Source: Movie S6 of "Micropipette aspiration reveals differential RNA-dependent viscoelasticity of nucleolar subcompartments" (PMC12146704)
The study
The authors work on the large nucleoli of stage V-VI Xenopus laevis oocytes. They use micropipette aspiration and imaging to measure the mechanical properties of nucleolar subcompartments, and test what RNA contributes by degrading it with RNase A.

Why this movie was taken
It is the untreated (no RNase A) condition, to be compared with RNase-treated nucleoli. Oocytes were incubated with Latrunculin A for 1 to 2 h to disrupt the nuclear actin meshwork in which nucleoli are normally suspended. The nucleus was then isolated into mineral oil and imaged at once by point-scanning confocal microscopy. No pipette is used. Magenta is NPM1-RFP, marking the outer granular component (GC); green is FIB1-eGFP, marking the dense fibrillar component (DFC). The paper describes low-FIB1 puncta inside the DFC as the fibrillar center (FC). Single view; one frame every 30 s, clock in h:min:s, 0 to 1 h 15 min. Scale bar 20 µm.

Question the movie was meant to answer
With RNA left intact, how do the nucleoli and their inner compartments behave over time after actin disruption, and on what timescale?

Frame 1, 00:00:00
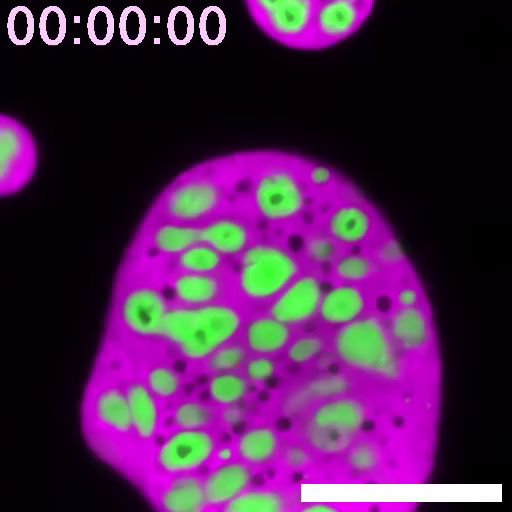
These are nucleoli from a frog oocyte nucleus, which normally carries hundreds to more than a thousand of them, built around amplified rDNA copies. In each one, rRNA is transcribed around the fibrillar center (FC), processed in the FIB1-rich DFC, and assembled into ribosomal subunits in the NPM1-rich GC. Earlier work treats these layers as immiscible, liquid-like condensates that nuclear actin holds apart. With actin disrupted, nucleoli can settle, touch and merge, so the movie asks how fast each layer flows and relaxes while its RNA is intact.

Merging appears well advanced at the GC level. One NPM1 body, about 35 µm wide, encloses dozens of separate DFCs with no GC boundaries between them, so it is probably many former nucleoli. Its tapered, bulging outline suggests that surface tension has not yet rounded it, whereas the smaller neighbours have smoothly curved edges. The DFCs lag behind: most remain distinct, and some are angular. A few are joined by FIB1 necks, including a dumbbell pair, which look like arrested or slow fusions, though one frame cannot show direction. Low-FIB1 FCs sit inside several DFCs. The small holes in the GC lacking both markers are probably trapped nucleoplasm or vacuoles.

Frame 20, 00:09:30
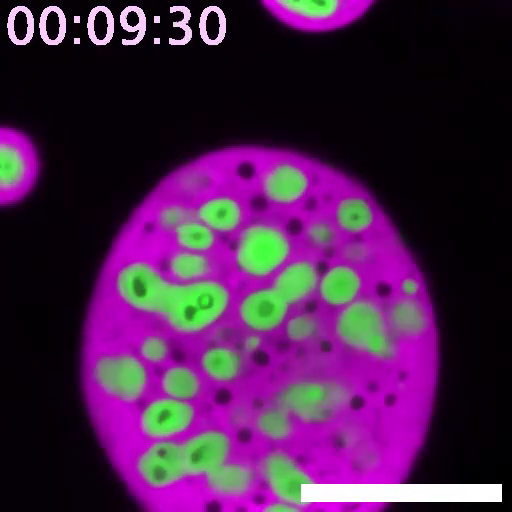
The GC flows and rounds within minutes, while the DFCs inside it also fuse, but sluggishly. The NPM1 body's shallow concave flank is gone within about 2 min, and by 5 min the outline is a smooth, still elongated ellipse, as expected if surface tension drives a liquid to shed excess surface.

DFC fusion is therefore slow rather than arrested, refining my first note. Two DFCs near that flank, separate at the start, join by about 5 min and blend into one blunt body. A pair in the lower left touches by about 2 min and shares a FIB1 neck by 5 min. A central pair also forms a neck by then; both remain dumbbells at 9:30. The large angular DFC rounds, yet its neck to its neighbour persists. Because smaller drops should relax faster, this lag suggests a higher viscosity-to-tension ratio in the DFC, probably reflecting its RNA-rich network.

FCs stay separate inside the joined DFCs. One becomes a low-FIB1 ring around a FIB1-positive core, possibly engulfed DFC material. The upper dumbbell's lost neck may simply have left the focal plane.

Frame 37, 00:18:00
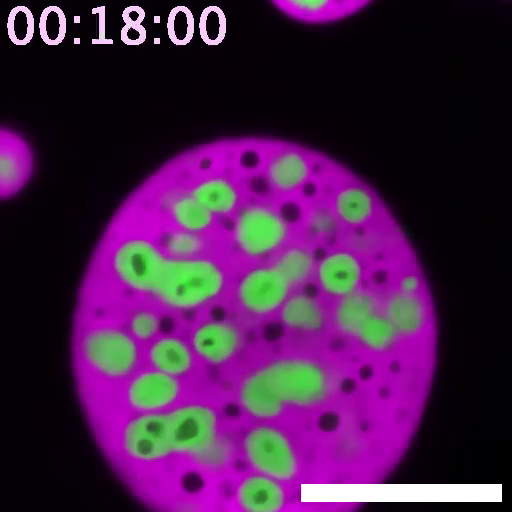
The GC is still flowing toward a rounder shape and carries its DFCs along. The NPM1 body widens slightly while DFCs farther from its visible end shift more toward it than those close by, which suggests the whole body is shortening along its long axis rather than just drifting.

This transport probably helps bring DFCs together, but their fusion stays slow. Two DFCs in the lower interior join by about 14 min into a single kidney-shaped body, still notched at 18 min. Two others near the upper flank close their gap and touch by 16-18 min. The older dumbbells keep distinct waists, with only modest neck thickening, so DFC relaxation takes tens of minutes, consistent with high effective viscosity.

FCs remain multiple within the joined DFCs. I would weaken my engulfment idea: the FC ring fades after about 14 min, and a second ring comes and goes in a neighbouring DFC, so rings may reflect changing optical sections as nucleoli move through focus.

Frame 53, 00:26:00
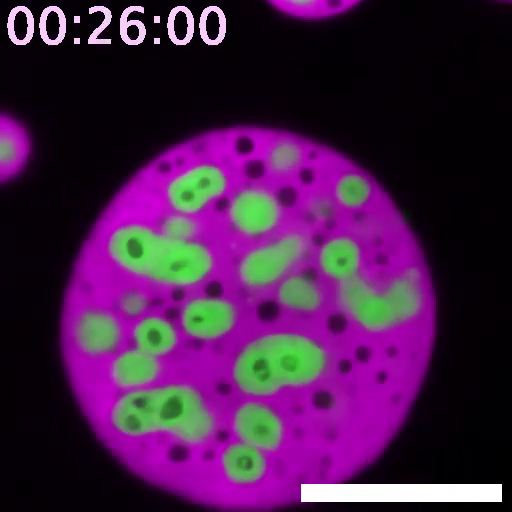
The GC has almost finished relaxing, while the DFCs are still partway through fusing. The NPM1 body's lower end comes into view, and by 26 min its outline is nearly circular, about 37 µm across, as expected for a liquid near its minimum surface.

DFC fusion spreads as neighbours come into contact. The two DFCs near the upper flank, touching at 18 min, keep a notch until about 22 min and form one capsule by 26 min. This is faster than I implied: small DFCs can largely merge within 8-10 min, whereas the older, larger dumbbell fills its waist but stays elongated. That fits slower capillary relaxation at larger size, though differences in RNA content are possible. Three DFCs near the right flank join into an unrelaxed V shape.

FCs join less readily, with one likely exception. In the dumbbell's larger lobe, two FCs still apart at 18 min are bridged by a low-FIB1 strip by 19 min and remain one elongated slit at 26 min. The FC in the other lobe stays sharp throughout, so a simple focus shift explains this poorly, although one plane cannot exclude a tilt. Elsewhere, two FCs stay distinct in the new capsule and three in the lower-left cluster, so DFC fusion mostly pools several FCs in one shell.

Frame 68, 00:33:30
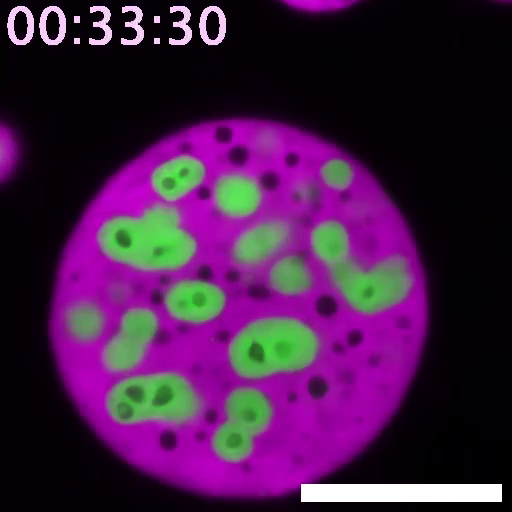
The GC has essentially finished relaxing, while the DFCs are still making new contacts and slowly rounding. The NPM1 body stays a near-circle about 37 µm across, so its outline no longer drives much internal flow; continued DFC encounters probably come from residual flow, settling or short-range drift.

Several contacts mature together. Two touching DFCs on the left form a neck by about 30-31 min, the lowest pair broadens its junction, and the DFC above the V-shaped cluster links to it by a FIB1 bridge. A small DFC also broadens its contact with the large dumbbell, though blur leaves its depth uncertain. The kidney-shaped body, joined by 14 min, has now lost its notch but remains oval.

The upper capsule is still elongated some 16 min after contact, so my 8-10 min describes neck filling, not full rounding. Its two FCs, and the three in the lower-left cluster, stay separate, while FCs that appear or fade elsewhere probably reflect focus.

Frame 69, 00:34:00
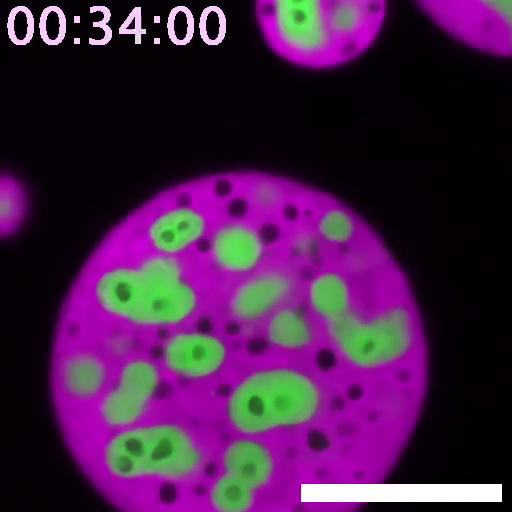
The nucleoli and their inner layers did not visibly remodel in these 30 s. The NPM1 body, its DFCs and the neighbouring nucleoli all shift together by about 5 µm, so this is a stage or whole-sample movement, not GC flow or settling of one nucleolus. Within the body, the DFCs keep their spacing. The left pair's neck, the lowest pair's waist and the bridge to the V-shaped cluster all persist, consistent with DFC relaxation taking many minutes.

The two FCs in the upper capsule and the three in the lower-left cluster remain separate. A faint second FC in the oval central DFC is lost, but probably through a small focus change rather than fusion.

The shift brings more of a smaller neighbour into view, about 13 µm across. Its smoothly rounded GC holds an elongated DFC with an FC and a second, fainter DFC, so the same nested organization exists outside the large merged body.

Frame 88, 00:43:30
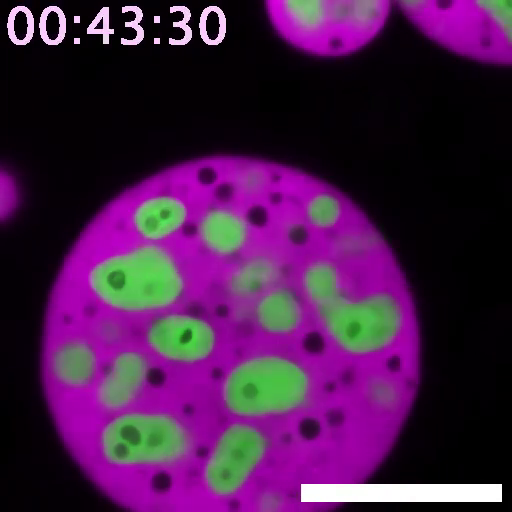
The DFCs keep coalescing inside a GC that has already relaxed, so their own surface tension is probably now driving most of the shape change. The NPM1 outline stays nearly circular at about 38 µm, while FIB1 necks and notches fill over several minutes. The small DFC on the large dumbbell blends in, its clefts mostly gone by about 39-40 min, leaving a rounded teardrop. That supports true fusion rather than the overlap in depth I had allowed for.

The lowest pair loses most of its waist and becomes a capsule by 43:30, and the V-shaped cluster fills into a kidney shape. Its bridge to the DFC above and the left pair's shallow notch persist, so DFCs relax at different rates, perhaps because of size, contact geometry or RNA content.

Outside this body, whole nucleoli are meeting: the gap between the 13 µm neighbour and a larger NPM1 body closes from about 3 µm at 34 min to contact by 43:30, as expected once actin no longer restrains them.

FCs remain distinct as their shells merge: two in the new capsule, two in the teardrop and three in the lower-left cluster. Some of these FCs fade or change outline, probably through focus changes, so I see no clear FC fusion here.

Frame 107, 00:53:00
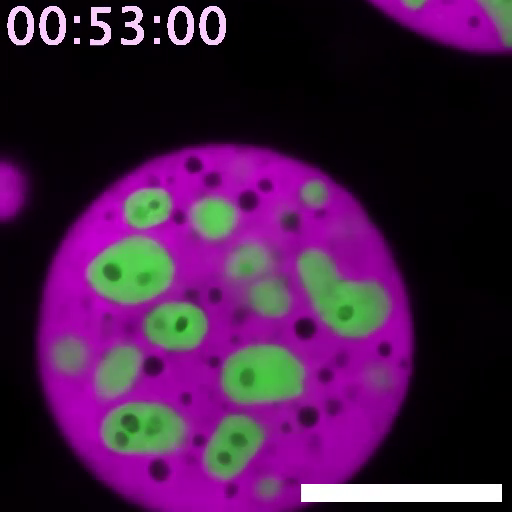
Two nucleoli now merge directly at the GC level, within minutes. The roughly 13 µm neighbour abuts a larger NPM1 body at 43:30. Their outlines are continuous by 44:00, leave only a shallow dip at 46:30 and form one smooth slope by about 48:00. Much of this lies outside the view, but the main body moves far less, so sample drift alone does not explain it. The neighbour's DFCs do not visibly dissolve: a FIB1 patch remains near the new edge, apart from the larger DFC.

Inside the main body, far smaller DFCs relax more slowly, strengthening the case for a more viscous, probably RNA-supported DFC. The teardrop becomes egg-shaped over the interval (length-to-width from about 1.5 to 1.3), the left pair loses its notch, and the lowest capsule shortens and widens. The bridge to the V-shaped cluster thickens into a broad arm but keeps a bend.

FCs do not visibly fuse in this interval: two remain in the capsule and three in the lower-left cluster. Second FCs sharpening in the teardrop and oval DFC probably reflect focus.

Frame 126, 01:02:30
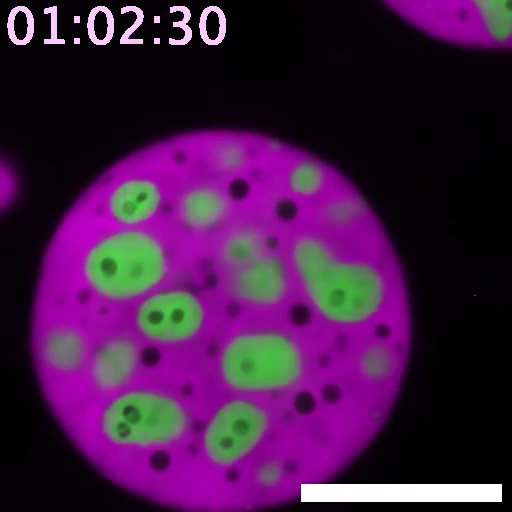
The DFCs are still relaxing under their own surface tension, now slowly and with no clear new fusion, inside a GC that stays at its minimum-surface shape. Nearly the whole NPM1 outline is visible, and it measures about 38 µm across. That supports a finished GC relaxation while DFCs a quarter of its size or less remain out of round.

The right-hand cluster changes most: its arm is drawn in and the bend shallows, so the whole body goes from about 1.9 to 1.7 times as long as wide. The egg-shaped DFC loses its pointed end, its ratio falling from about 1.3 to 1.2. The blunt DFC in the lower centre rounds off its corner by about 58 min, yet stays boxy, and the lowest capsule broadens. This gradual approach to roundness fits a very viscous liquid, probably stiffened by RNA, though a weak elastic contribution is possible. Two blurred central DFCs overlap more, but may lie at different depths.

FC pairs keep their spacing. The third FC in the lower-left cluster fades while a second appears in the right-hand cluster, and GC vacuoles sharpen or vanish too, so focus drift is likelier than FC fusion.

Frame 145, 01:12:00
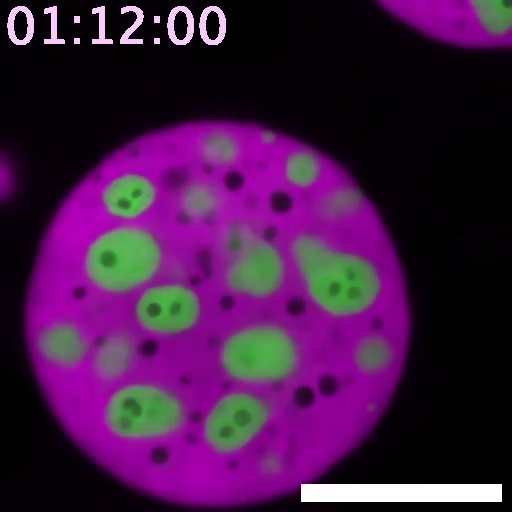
Some DFCs keep creeping toward rounder shapes inside a GC that finished relaxing long ago, with no clear new fusion, while others have stalled. The NPM1 outline remains nearly circular at about 38 µm. The lower-left cluster shortens from about 1.5 to 1.4 times as long as wide, and the right-hand cluster from about 1.7 to 1.6 as its arm tapers into the body, though the arm's blurred tip makes the length uncertain. The boxy lower-central DFC hardly changes (about 1.4). The small oval DFC and the upper capsule hold at about 1.3 and 1.2. Smaller drops should round fastest, so viscosity alone may not explain them; probably their paired FCs, or some elasticity, help to hold the shape. Areas of the egg-shaped and lower-central DFCs shrink by about 10%, so part of any change may come from a moving focal plane.

FCs stay separate: the oval DFC's pair keeps its roughly 2 µm spacing. The egg-shaped DFC loses its faint second FC by about 1:05:30, while a third appears in the right-hand cluster. Nearby DFCs and vacuoles also fade or sharpen, so focus drift explains this better than FC fusion. The two blurred central DFCs still touch or overlap without resolving into one.

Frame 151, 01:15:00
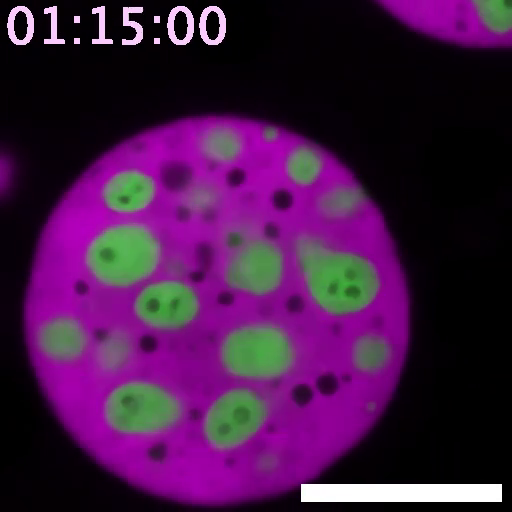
The nucleoli barely remodel in these last 3 min, which again shows how slowly the DFCs relax. The NPM1 body stays nearly circular at about 38 µm, while the lower-central DFC keeps its boxy oval shape and the lower-left cluster its blunt taper. The right-hand cluster's FIB1 arm looks shorter and fainter. A large GC vacuole sharpens while a nearby blurred DFC dims, so the arm may be leaving focus, and I would not count this last shortening as relaxation. FCs fade in the lower-left and upper-left DFCs, probably for the same reason. The oval DFC's pair stays about 2 µm apart.

With RNA intact, the GC rounded within about 26 min, whereas much smaller DFCs fused over roughly 10-40 min and several remain out of round at 75 min. FCs mostly stayed apart, with one likely joining at about 19 min. This fits a liquid-like but far more viscous DFC; RNA's contribution is an inference that needs the RNase comparison.

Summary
Xenopus oocyte nucleoli are nested condensates: FCs sit inside FIB1-rich DFCs, which sit in an NPM1-rich GC. Nuclear actin normally keeps nucleoli suspended and apart (PMC4649616); with it disrupted, surface tension can drive merging and rounding. At 0 min one NPM1 body already enclosed about 30 visible DFCs, so it was probably many former nucleoli. Its GC lost a shallow concave flank by 2 min and was nearly circular by 26 min, about 37 µm across. A neighbouring pair of GCs met at 43:30 and merged by about 48 min, partly out of view.

DFCs kept their identity within the GC and fused with each other more slowly. Small pairs filled their necks in about 8-10 min, and larger or later contacts took 10-40 min. Fewer, larger DFCs remained, some still oval or tapered at 75 min. FCs gathered in shared DFCs and mostly stayed separate, with one likely joining at about 19 min. Vertical movement through focus limits counts of DFCs and FCs.

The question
With RNA intact, all three layers persist: the GC relaxes within about 26 min, while DFCs fuse and round over tens of minutes to more than an hour. The 0 and 26 min frames show GC rounding; 26, 34, 62:30 and 75 min show a DFC pair becoming a capsule. Since DFCs are several-fold smaller yet slower, their viscosity-to-tension ratio is probably higher, although low DFC-GC tension, the surrounding GC's viscosity or weak elasticity could contribute. The paper's RNase A movie (S7) gives the comparison: two DFCs about 14 µm across, larger than any here, join and go from a length-to-width ratio of 2.0 to 1.04 in about 30 s. RNA therefore seems to be what slows DFC relaxation, though that is one nucleus per condition and RNase may also change DFC composition or tension. This movie answers behaviour and approximate timescale clearly, but mechanics only partly: merging began before imaging, and this is one plane.

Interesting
1. Most FCs approach but stay apart. In the lowest DFC pair, FC spacing falls from about 3.6 µm (26 min) to 2.3 µm (47 min), then holds to 75 min although the DFC keeps shortening. In the large dumbbell, by contrast, two FCs seem to join at about 19 min. Viscous DFC between them, or rDNA and nascent transcripts, may hinder contact. I am fairly sure of the separation, less sure of the one joining, and unsure of the cause. Test: 3D imaging with rDNA and Pol I labels, with and without transcription inhibition.

2. GC vacuoles seem to coarsen. The largest marker-free holes grow from about 1.6 µm at 0 min to 2 µm by 18 min, and visible holes fall from about 25 to 17 by 75 min, while many small ones persist. They may be trapped nucleoplasm that coalesces or ripens. Confidence is moderate, because focus changes. Test: track them in z-stacks with a nucleoplasmic dye.

3. DFCs relax unevenly. The egg-shaped and lower-central DFCs have similar areas and the same elongation at 43:30 (about 1.5), yet reach 1.25 and 1.4 by 62:30. The much smaller oval DFC and upper capsule, each with two FCs, stay near 1.3 from 53 to 75 min. Size alone does not explain this; RNA content, contact geometry or an FC pair propping the shape could. Confidence is low to moderate in one plane. Test: measure 3D relaxation against FC number, RNA stain and FIB1 FRAP.

